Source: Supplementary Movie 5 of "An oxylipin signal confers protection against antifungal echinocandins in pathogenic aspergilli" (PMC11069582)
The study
The authors work with the pathogenic mould Aspergillus fumigatus and related species. They film conidia (spores) incubated with echinocandin antifungals, which inhibit synthesis of the cell wall polymer beta-1,3-glucan, with the fungal oxylipin 5,8-diHODE, with both, or with solvents only, and ask how these treatments affect germlings and hyphae.

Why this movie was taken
It is the solvent-only control of a four-movie set in the wild-type laboratory strain CEA10. Conidia sit in liquid glucose minimal medium (GMM) with 1% DMSO plus 1% ethanol, the vehicles for the drug and the oxylipin; no drug or oxylipin is present. About 1000 conidia were placed in a well of a 96-well plate at 37 °C. Single panel, phase microscopy, 10X objective, greyscale; no fluorescent marker or dye. Images were taken every 15 min for 21 h, from 3 h to 24 h after inoculation; the file holds many repeated frames, and no clock is seen in the first and last frames. Scale bar 100 µm.

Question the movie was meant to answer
How do wild-type CEA10 conidia behave and develop over this period with vehicle alone, as the baseline for the treated wells?

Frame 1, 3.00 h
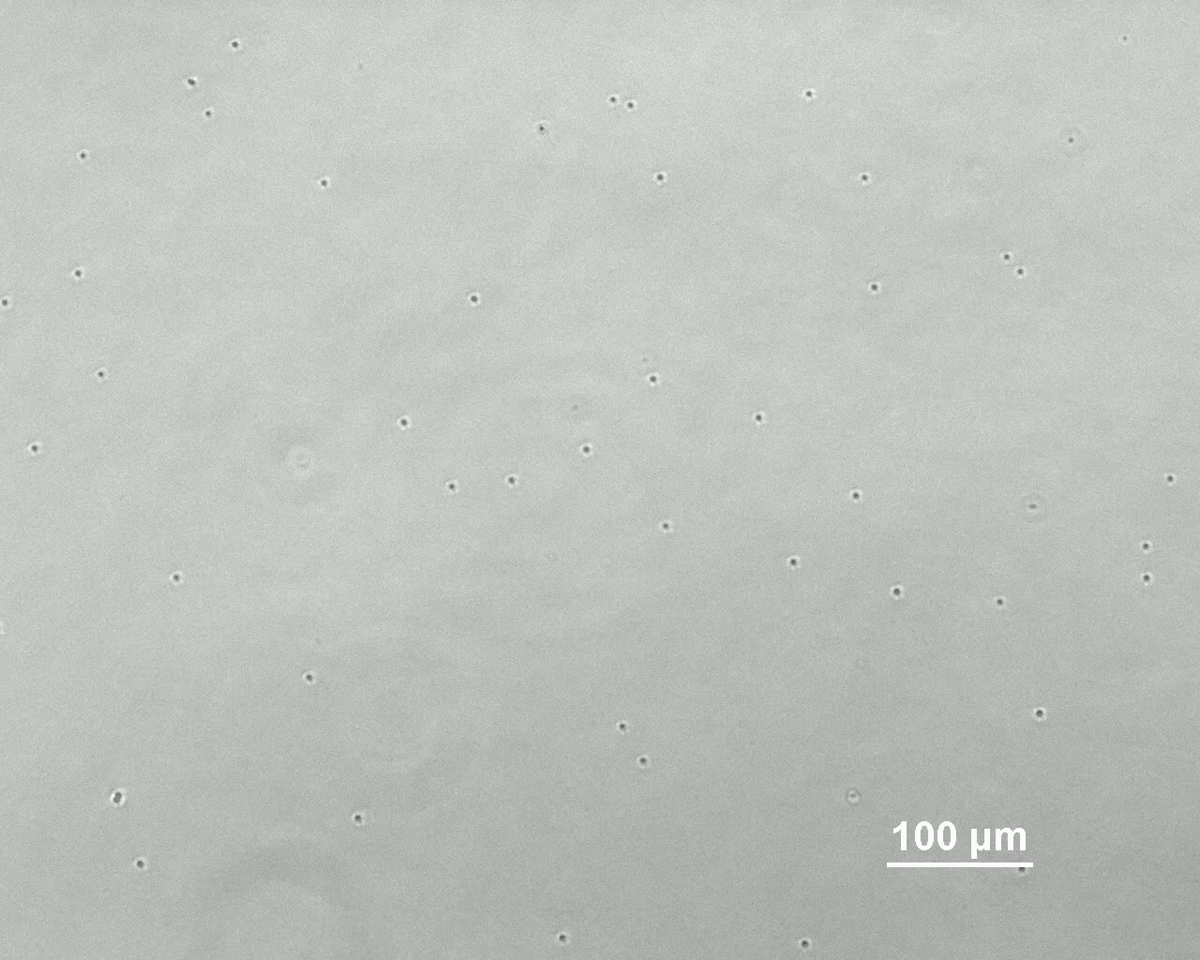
Each conidium of *A. fumigatus* is a dormant, single-celled spore whose wall of glucans, chitin and galactomannan is covered by hydrophobin rodlets and melanin. In other work, water, warmth and a carbon source such as the glucose here break dormancy: the spore resumes metabolism, takes up water and swells evenly in all directions, sheds its outer layers, then picks a polarity site. There, actin and microtubules deliver vesicles carrying wall synthases to a single apex, and a germ tube emerges that becomes a septate, branching hypha. Beta-1,3-glucan synthase at that apex is the echinocandin target, and 5,8-diHODE is known as a signal that increases lateral branching (PMC7557911). With only DMSO and ethanol added, this well shows growth and branching without extra oxylipin, although the fungus can make and secrete its own 5,8-diHODE (PMC7557911).

At 3 h the population is still in the pre-polar stage: roughly forty conidia lie scattered over the well floor, mostly alone with a few close pairs, each a compact, round, refractile body with no germ tube. They are probably swelling, since germ tubes of this species usually appear several hours after wetting at 37 °C, but one frame at 10X cannot separate swelling from dormancy, nor show which spores are viable. The wide spacing leaves each germling room to grow before it meets a neighbour.

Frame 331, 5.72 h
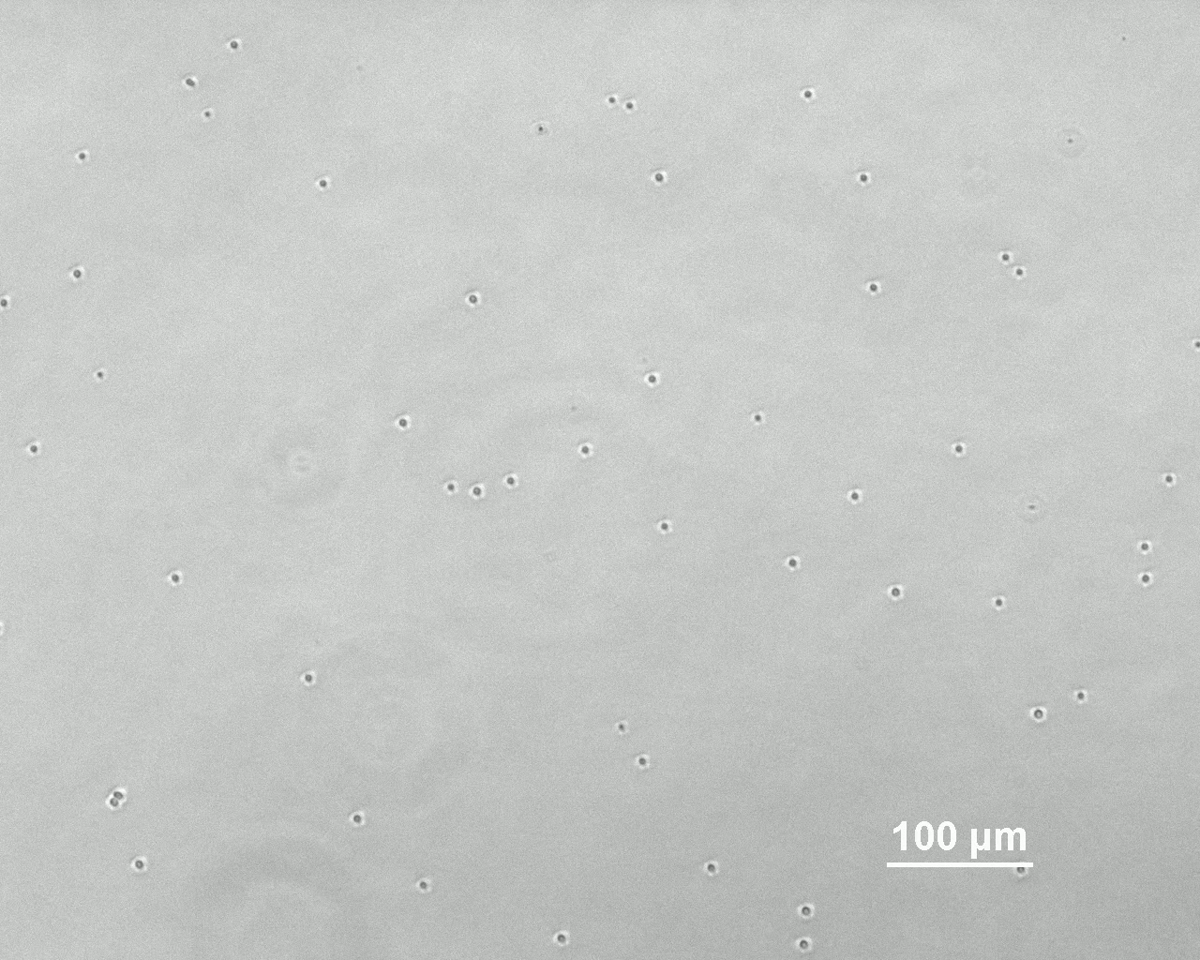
The conidia are now swelling isotropically: many bodies have become larger and rounder, with a wider dark centre and a stronger halo, while staying in place. The enlargement is gradual, already measurable by 4 h and plain by about 4.5 h, and no germ tube is visible by 5.7 h. The upper cell of the touching pair has become slightly oval, so it may be the first to choose a growth axis. Focus drift could mimic some enlargement, but neighbours in the same frame differ: several conidia remain small while others have clearly grown. The spores therefore leave dormancy out of step, or some are not viable. Underneath, water uptake and wall loosening are probably coupled to new wall synthesis over the whole surface. The two members of the touching pair both enlarge as separate bodies, which fits two swelling conidia better than budding.

About seven further conidia appear fully formed at separate times, some beside established ones. They probably settled or drifted in from the liquid, as spores do not divide at this stage.

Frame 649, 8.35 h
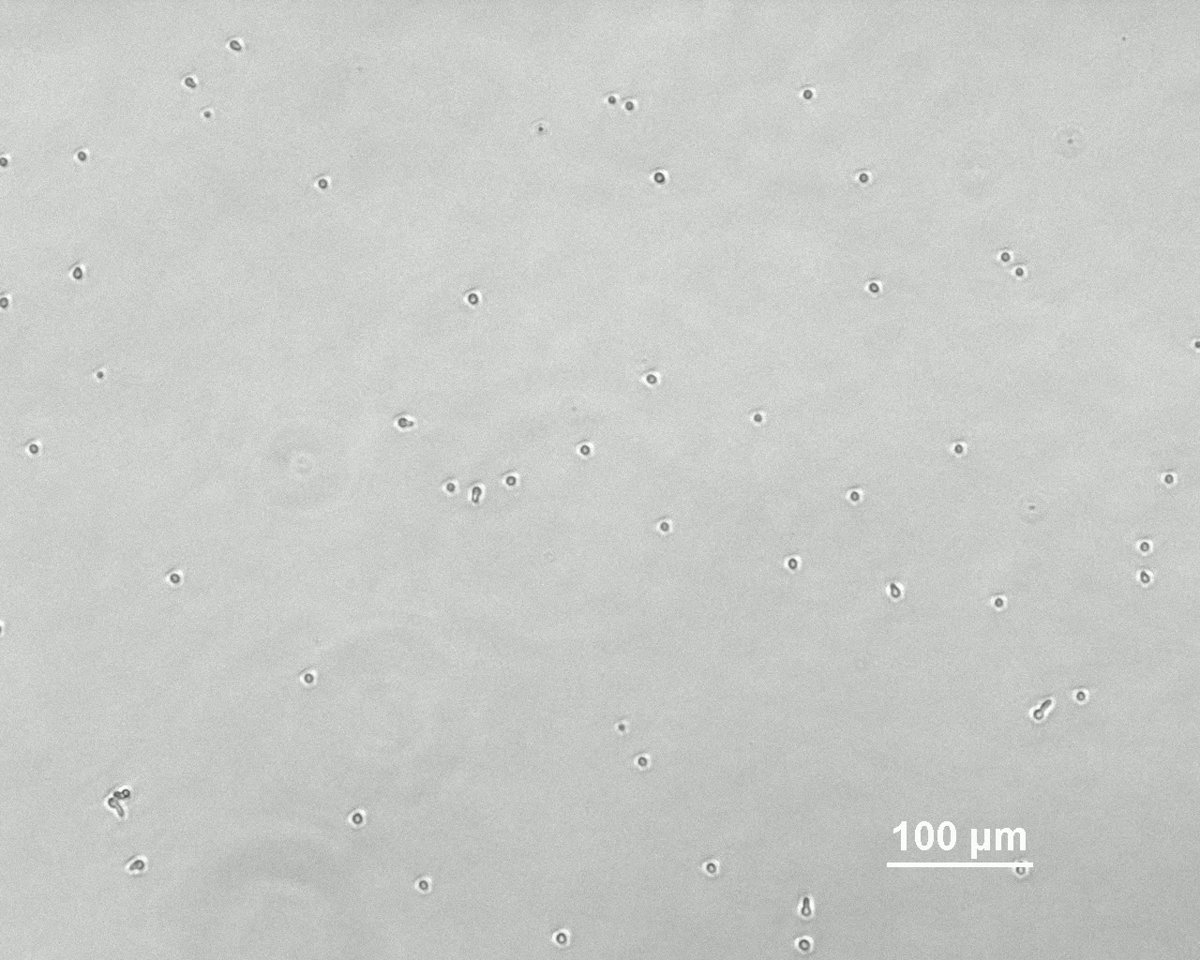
The most advanced conidia have now broken symmetry: growth that enlarged the whole spore is concentrating at one site and pushing out a germ tube. The touching pair leads. Its upper spore elongates from about 6 h and bears a distinct outgrowth by about 6.5 h, its partner follows at about 7.2 h, and by 8.35 h each spore has its own tube, the two diverging. An isolated conidium bulges at 7.04 h, has a short tube by 7.47 h, and then extends it slowly, at roughly 5 µm/h. A few others bear short tubes or buds, and several are only pear-shaped, while most remain round and a few small ones hardly change.

The early germinators were mostly among the larger spores at 5.7 h, which fits swelling preceding polarity, although some large spores are still round. Underneath, Cdc42-type signalling and actin probably focus secretion and glucan synthase at the new apex. One tube points toward a neighbour and another away, giving no sign of a shared directional cue. Vehicle therefore permits germination, but out of step. Such asynchrony, with first tubes at about 7 h in minimal medium, is also reported for a related laboratory strain (PMC7825634).

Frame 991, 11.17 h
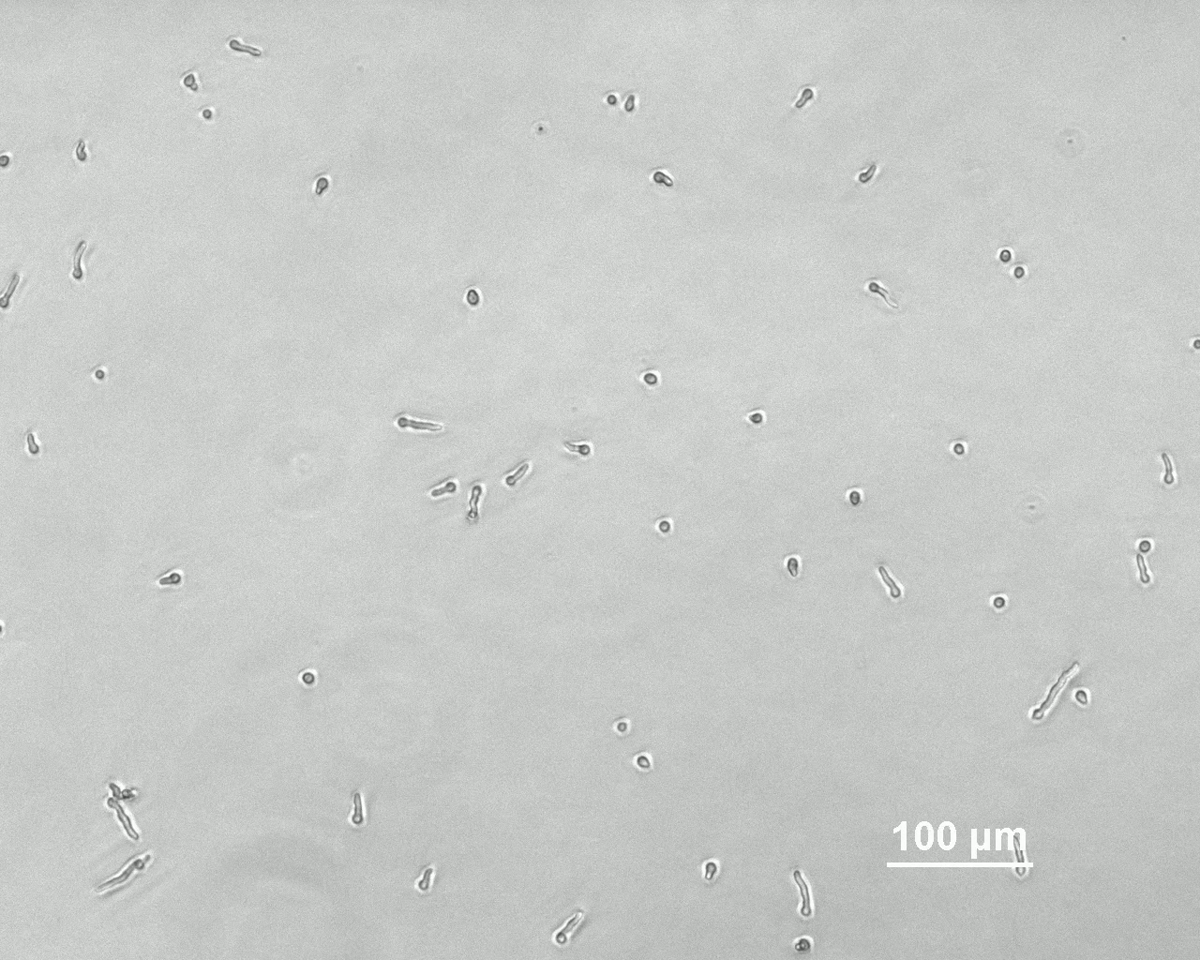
Germination has spread to most of the population: roughly 30 bodies now carry a germ tube or distinct bulge, against about ten at 8.35 h. Each founding spore stays in place while its tube lengthens at nearly constant width, as expected if secretion and wall synthesis are focused at the apex. Over this interval the most advanced germling extends about 10 µm/h and the isolated one nearer 7, both somewhat faster than just after emergence.

Recruitment remains staggered. Some large spores stay round until about 10 to 11 h before budding, so size alone does not set the moment of polarisation. Several small conidia have only now swollen slightly, which suggests late activation rather than death.

Most germlings have one unbranched tube, but the first second axes are appearing. One germling near the lower-left pair has a long tube and, from about 11 h, a short stub on the opposite side of the spore, probably a second germ tube, though an adjoining conidium is possible. A member of the pair itself also pushes out a new process from about 10 h. Tube directions vary widely, again giving no sign of a shared cue.

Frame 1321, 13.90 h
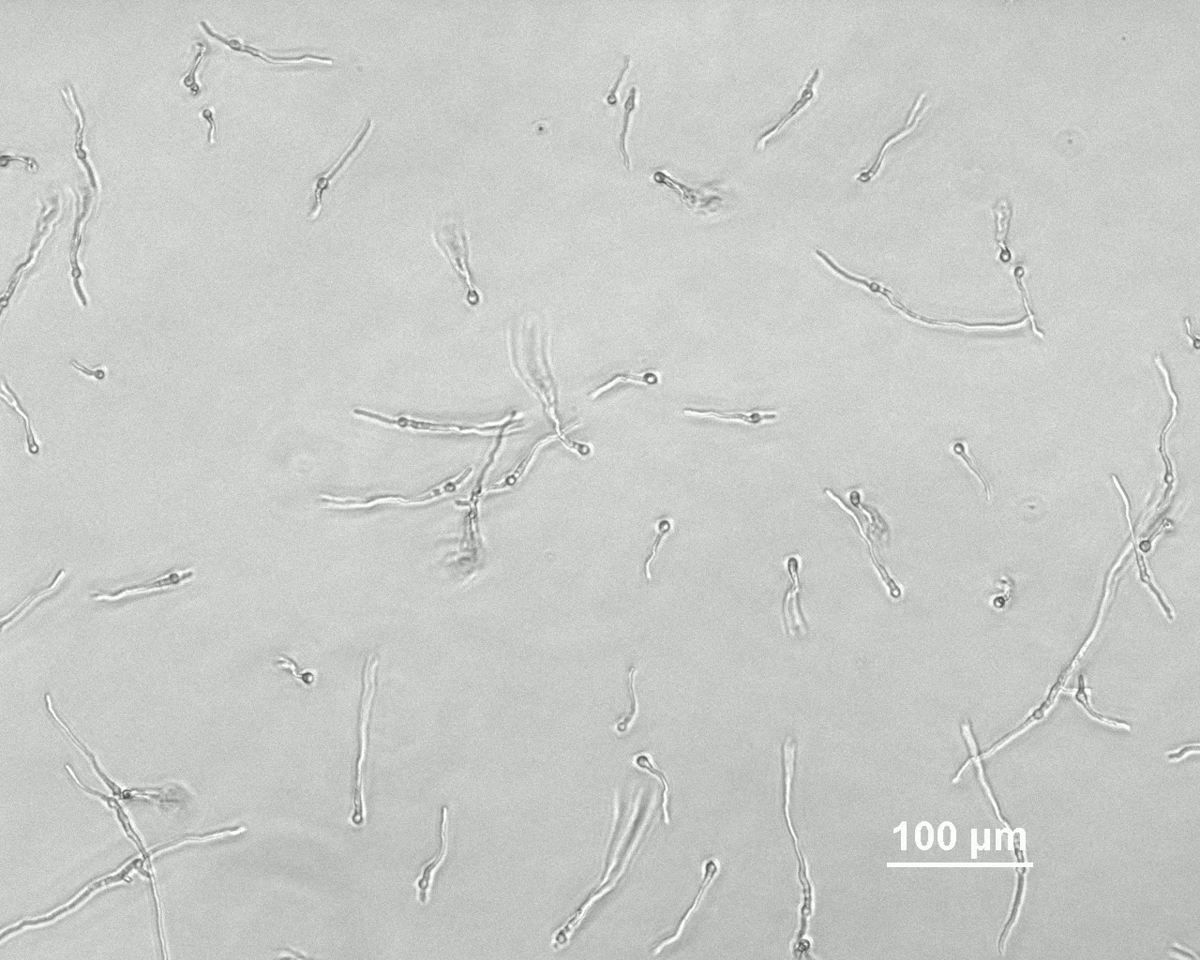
Growth has shifted from tube emergence to rapid tip extension, and nearly every founding spore now carries a germ tube, including the late small ones, so those were delayed rather than dead. Extension accelerates: one lone germling lengthens at roughly 12 µm/h until about 12.1 h, then at about 50 µm/h after 13 h. The growing tube probably supplies more wall-building vesicles to its single apex as its cytoplasm expands.

Many spores also establish a second axis, at different times. The longest germling in the right half has a second tube opposite the first by about 12 h, while the isolated germling grows one tube until about 13 h before sending another from the opposite side of the spore. The earlier lower-left stub is now a long tube, which supports a second germ tube. By 13.9 h roughly half of the germlings have two tubes. This bipolar pattern suggests that the first apex no longer monopolises the polarity machinery.

Several distal tubes blur and fan out, probably because they rise into the liquid. Hyphae now cross and keep growing, though this projection cannot establish contact or fusion. A few short lateral stubs may be first branches, but septa are not resolvable.

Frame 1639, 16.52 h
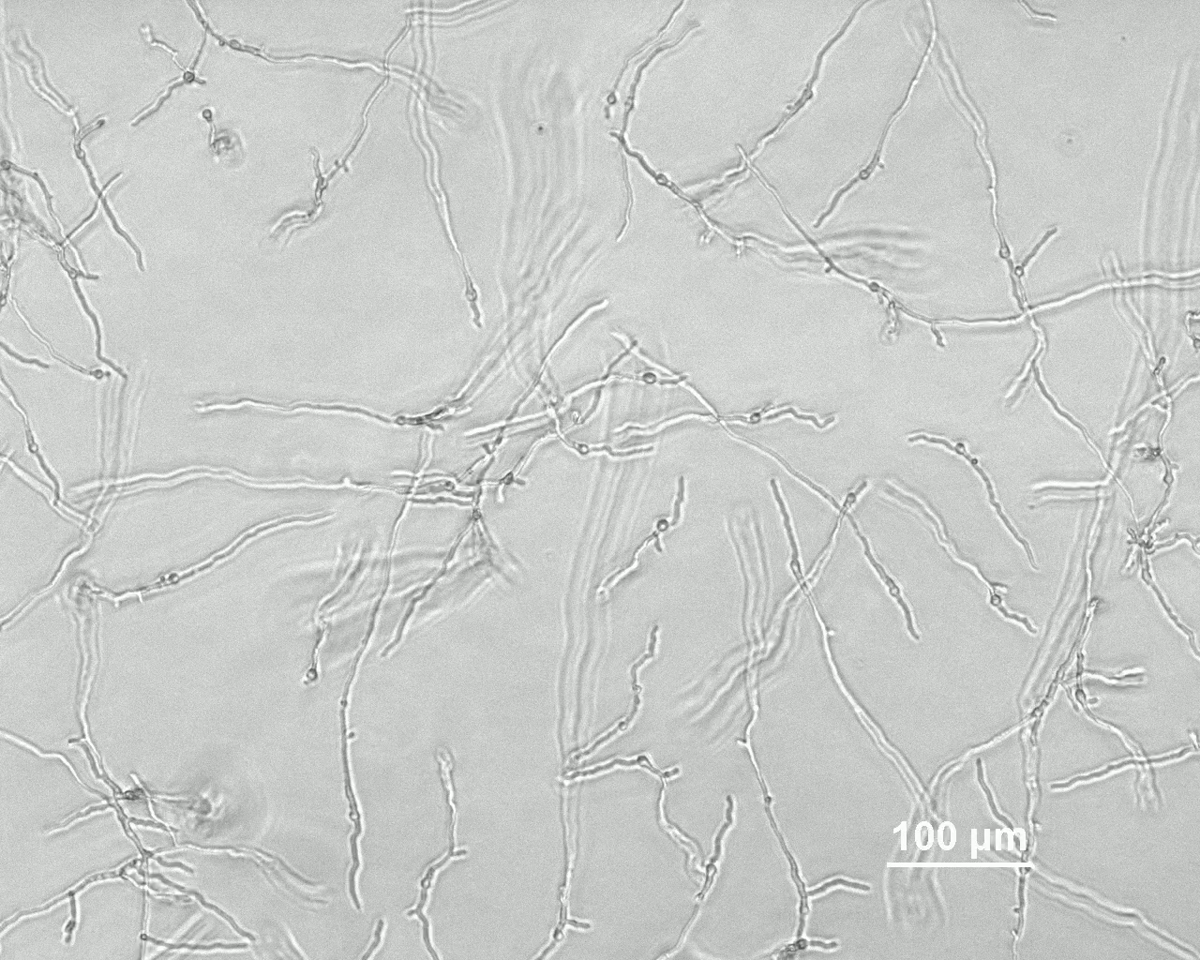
The population now combines fast tip extension with lateral branching, beginning to build a mycelium. Leading tips near the central cluster average roughly 65 µm/h, above the 50 µm/h noted earlier, while neighbours run nearer 40. A longer hypha can probably feed its apex with vesicles from more cytoplasm, as in other filamentous fungi.

Short side branches become widespread from about 15.2 h, mostly on older hyphal segments and near founding spores, well behind the tips. Each marks a new polarity site, probably in subapical compartments, though septa remain unresolved.

More germlings become bipolar, and apices of one spore do not grow equally. In a left-hand germling, the shorter tube gains about 100 µm while its sister barely advances in projection; that tip may have slowed or turned upward. One fan-blurred tube becomes sharp and long in a single exposure at about 15.4 h, supporting a hypha that had lifted off the floor, and its spore then sends out a second tube on the opposite side. Hyphae cross freely; fusion cannot be judged. A few germlings still lag, so asynchrony persists under vehicle.

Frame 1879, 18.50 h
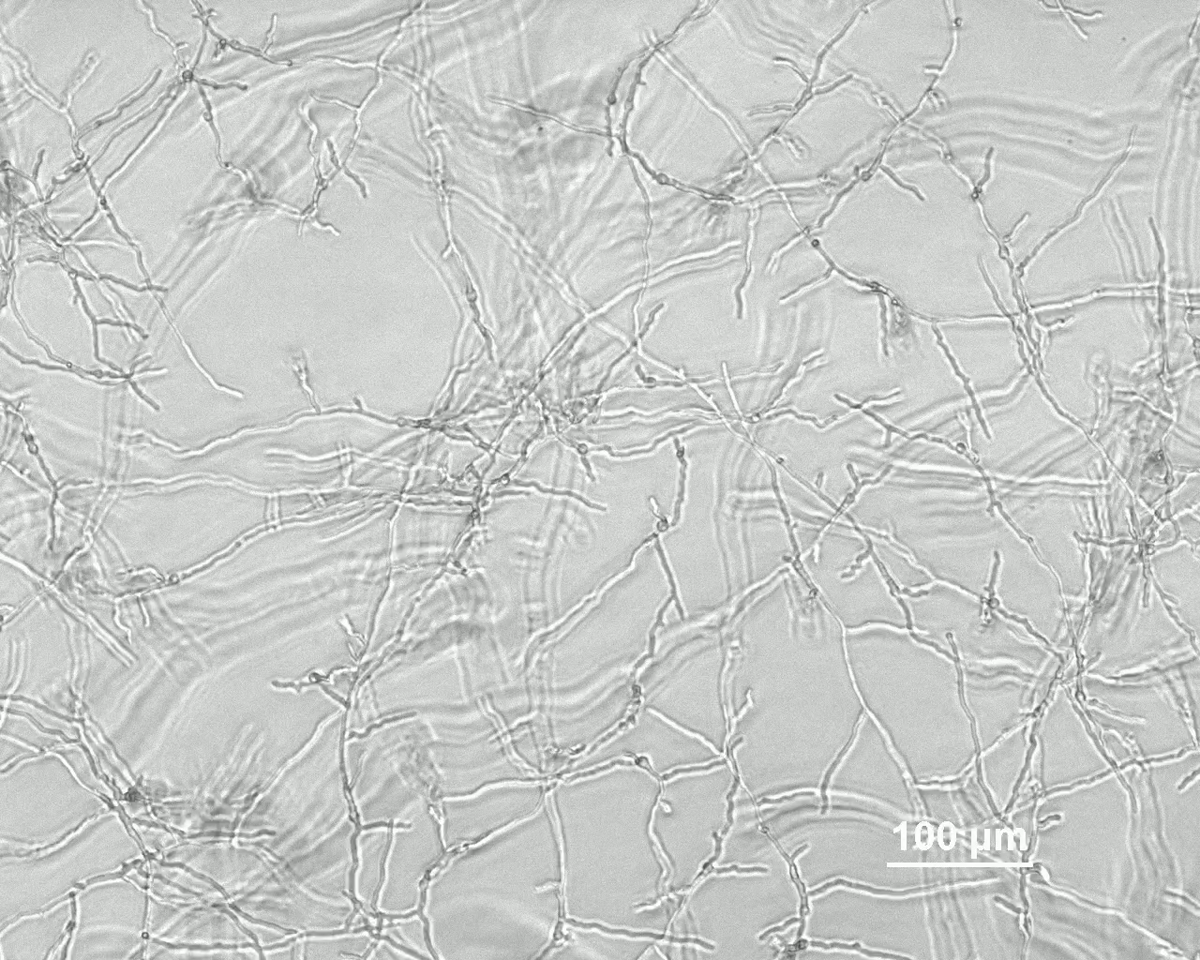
The colony is now gaining biomass mainly by multiplying apices: many earlier stubs have become side hyphae, fresh stubs keep appearing, and the separate germlings now overlap as a mycelial mesh. As in other filamentous fungi, a branch probably gives wall-building vesicles a new outlet when a hypha makes more than its leading tip can use. New apices perform unequally: on one parent hypha below the central cluster, a branch only a stub at about 17.5 h grows tens of micrometres within the hour, while an older stub on the opposite side reaches only about 45 µm by 18.5 h.

A lone mid-field germling advances its lower tip at roughly 35 µm/h and adds a branch near its spore. Blurred bands multiply, so much growth is probably above the floor. One germling's tube swings sideways around its fixed spore between 16.5 and 16.9 h, supporting passive movement of a floating hypha rather than apical turning. Tips show no general arrest or lysis; crossings still cannot establish fusion. Vehicle alone thus permits abundant lateral branching, the baseline for judging 5,8-diHODE.

